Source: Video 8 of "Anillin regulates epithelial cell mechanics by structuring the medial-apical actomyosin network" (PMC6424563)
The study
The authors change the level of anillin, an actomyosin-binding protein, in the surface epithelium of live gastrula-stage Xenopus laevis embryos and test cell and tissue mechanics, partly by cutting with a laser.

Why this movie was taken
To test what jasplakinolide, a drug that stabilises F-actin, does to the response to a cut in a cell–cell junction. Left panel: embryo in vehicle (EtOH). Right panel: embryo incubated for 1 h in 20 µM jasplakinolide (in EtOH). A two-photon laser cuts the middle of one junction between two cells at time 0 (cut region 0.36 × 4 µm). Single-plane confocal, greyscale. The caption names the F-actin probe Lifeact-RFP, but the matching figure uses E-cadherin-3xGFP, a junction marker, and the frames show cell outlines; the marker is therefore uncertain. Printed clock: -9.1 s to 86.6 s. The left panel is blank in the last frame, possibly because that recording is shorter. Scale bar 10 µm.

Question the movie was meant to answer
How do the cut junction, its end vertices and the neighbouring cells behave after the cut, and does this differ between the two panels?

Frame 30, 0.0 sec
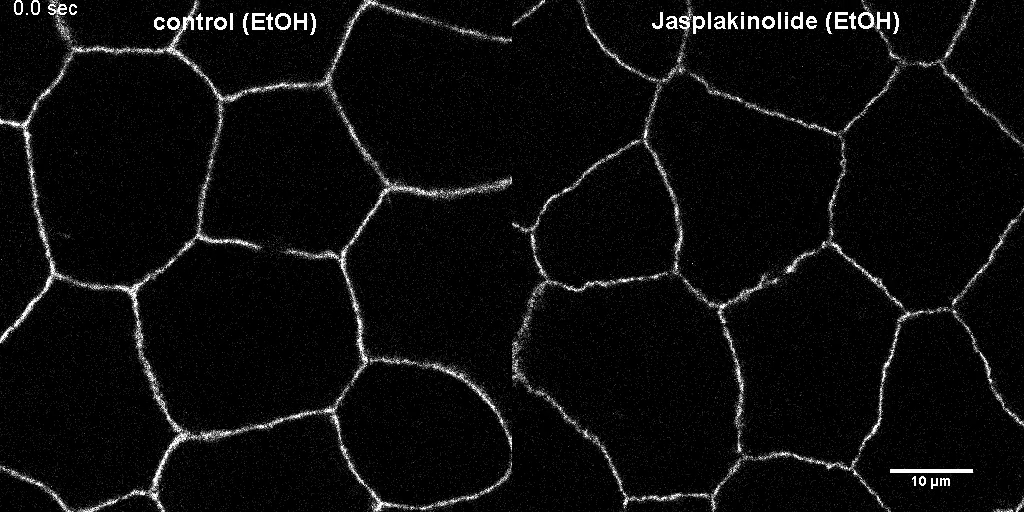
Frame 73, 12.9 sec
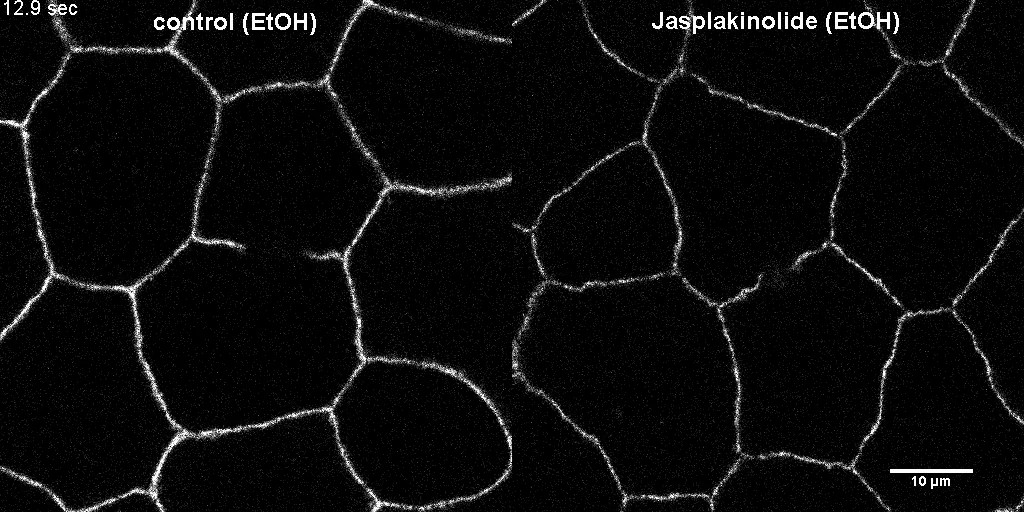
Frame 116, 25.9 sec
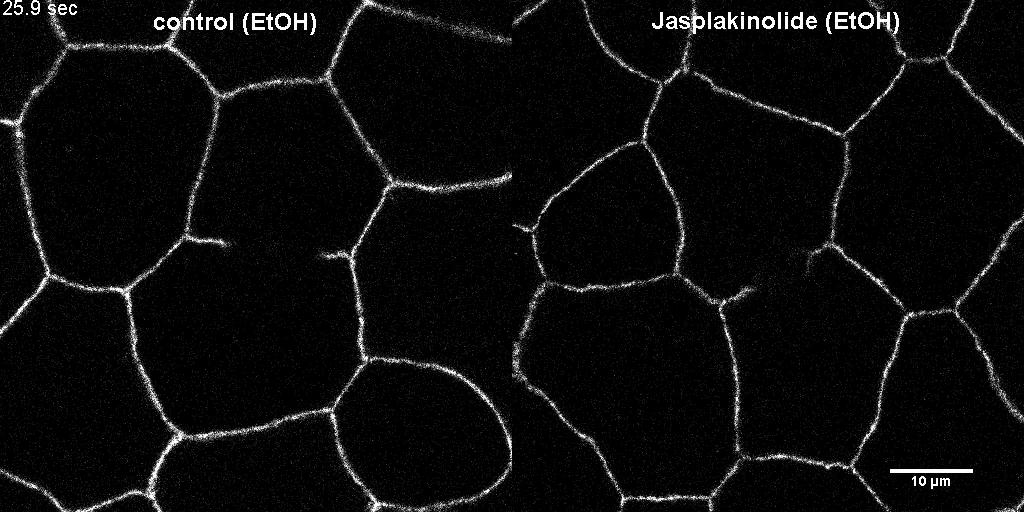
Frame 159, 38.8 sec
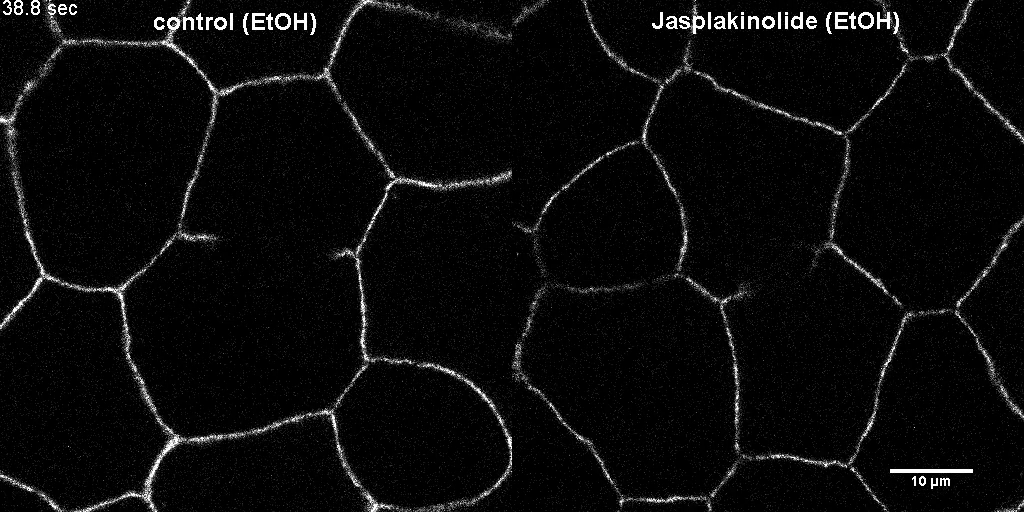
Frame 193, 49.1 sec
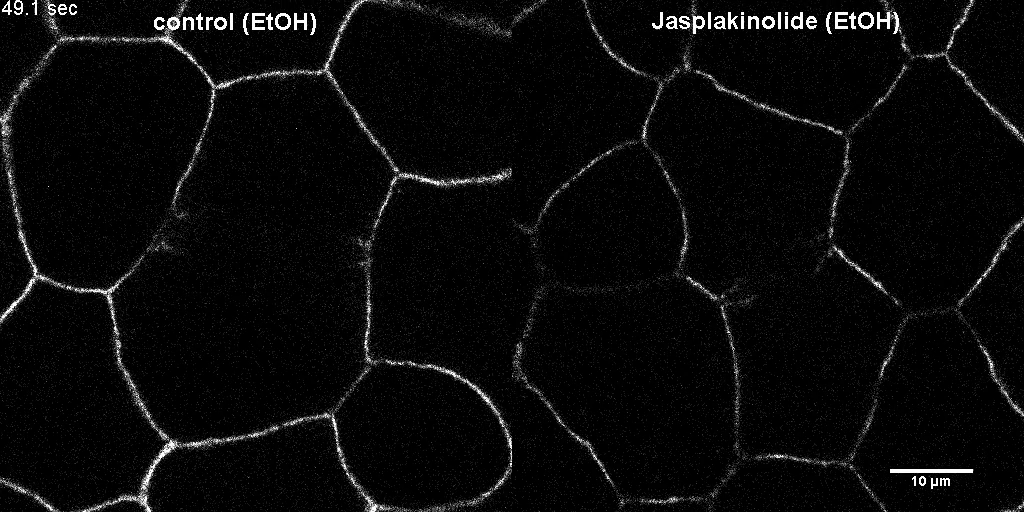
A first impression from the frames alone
The control opening accelerates instead of relaxing. Seen: the control end vertices move apart slowly at first, then faster, and faster again once the stumps fork. They slow only near the end of the recording. Established: a pre-stressed elastic junction in a viscous medium should move fastest right after the cut, then decay. Inference: either load-bearing links left after the cut fail progressively, or surrounding actomyosin keeps contracting. Initial recoil speed would then be a poor summary of this response, because most displacement comes from a later process.

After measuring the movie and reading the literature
A cut cell junction opens slowly, then faster
After a laser cut in one frog embryo junction, its two ends drift apart slowly and then speed up as the leftover stubs peel open, a shape that the paper's own average of 47 control cuts already shows without comment; what causes it was not tested.

What could not be tested comes first. The cause of the acceleration was not tested: no recording here has acute myosin inhibition, a membrane marker, or enough control cuts to align to stub peeling. The one timing test available, onset of splaying against onset of fast motion, gave clear coincidence in 1 of 4 opening cuts, rough coincidence in 1, and a lag of 10 s or more in 2.

The motion itself is real. An elastic junction should spring apart and then settle. In this control cut the ends separate at 0.055 µm/s in the first 6 s after the 0 s image, about 0.12 µm/s at 20-27 s, slightly less until 40 s, then about 0.6 µm/s at 46-52 s before slowing. A decaying exponential fails and an accelerating curve fits best over 18 s. The outline from seven other vertices shows the same burst, so neither drift nor the forked vertices create it. One part counts against the reader's title: 3.9 s pass around the cut, and in 2 of 3 opening cuts without jasplakinolide or overexpression the mean speed in that interval exceeded the next 6.5 s. A fast recoil may come first, unseen.

Both other such cuts also speed up later, though the Video 1 control is nearly steady to 33 s and the knockdown is usable only to 19 s. The overexpressing cell does not open; the jasplakinolide cell waits about 55 s.

The reader offered progressive failure of links, or continuing contraction. I put failure at about 50%. In the main control the stubs shorten, then splay as the vertices speed up, and jasplakinolide vertices part only after peeling has reached them. Against it, Video 1 control splays 20 s before speeding up, and an overexpression stub shortens further than the control's left stub without a burst. Pull or wound-like expansion remains close: cuts across the cell surface, which sever no junction, also expand without decay, and here the cell pair first shrinks, then grows.

The paper already plots this shape: its 45 s average of 47 control cuts is sigmoid, and 18 s averages do not decay. The authors describe peeling before separation with jasplakinolide and overexpression, and caution that recoil is not tension alone. They use distance at fixed times, so the warning about initial speed does not strike their measure. Fig 1-figure supplement 2 was not opened. Searches found nothing closer. An ordinary feature of this dataset, of modest interest.

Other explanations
(1) Pull by neighbours, or wound-like apical expansion of the damaged cells, as main cause: about 38%; likely contributes in any case. For: the cell-pair outline first shrinks (-1.5 µm²/s, 0-6 s) and grows only afterwards; medial-apical cuts that sever no junction also expand without decay over 18 s (Fig 3D,E, n = 33-49 cells per group; Video 4). Against: the abrupt step at 42 s in Video 8 control and the 55 s wait in jasplakinolide, though a delayed rupture of the cell apex could give both. (2) Elastic recoil in a viscous medium as the whole response: rejected after 0 s, about 2%; as an unseen first step in the 3.9 s cut interval it is likely. (3) Artefact: about 5%. Repeats removed, drift excluded, scores at least 0.98 to the fork; junction dimming after about 50 s could be focus or height change and affects only the last values. (4) Incomplete initial cut: about 5% as the sole cause; faint signal bridges the gap at 0 s; overlaps with progressive failure.

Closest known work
Nearest: PMC6424563, the source (opened): same experiment, same sigmoid average (n = 47), and peel-then-separate for jasplakinolide and overexpression. Left as new: only the explicit statement that a control cut accelerates, and a possible timing link to peeling at the vertex, which is untested. PMC5361196 (opened by keyword): tension on cadherin in early Xenopus, no match for ablation, recoil, exponential or Kelvin, so no comparison. PMC10366990, PMC4775222 and PMC6787039: openings only, not opened. Five searches found no paper on accelerating junction recoil; titles and abstracts only, so absence is weak evidence.

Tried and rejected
First outer-vertex set was misplaced, redone with checked overlays. Threshold stub lengths unreliable in the dim knockdown, early jasplakinolide and parts of Video 1 control (jumps); only visible splaying used there. Knockdown tracks after about 19 s rejected (focus drift, low scores). 'Burst is timed to splaying' rejected as a general rule: 2 of 4 cuts lag by 10 s or more. 'Slow from the cut' not sustained: cut interval faster than the next window in 2 of 3. Unzipping not proved by stub brightness (left 34 to 22, right 27 to 10 units by 39 s): bleaching, focus and contraction not separated. Rise of signal inside the open cells too small to interpret. Not runnable here: acute myosin inhibition, membrane or myosin imaging, many control cuts aligned to splaying, source-data fits.

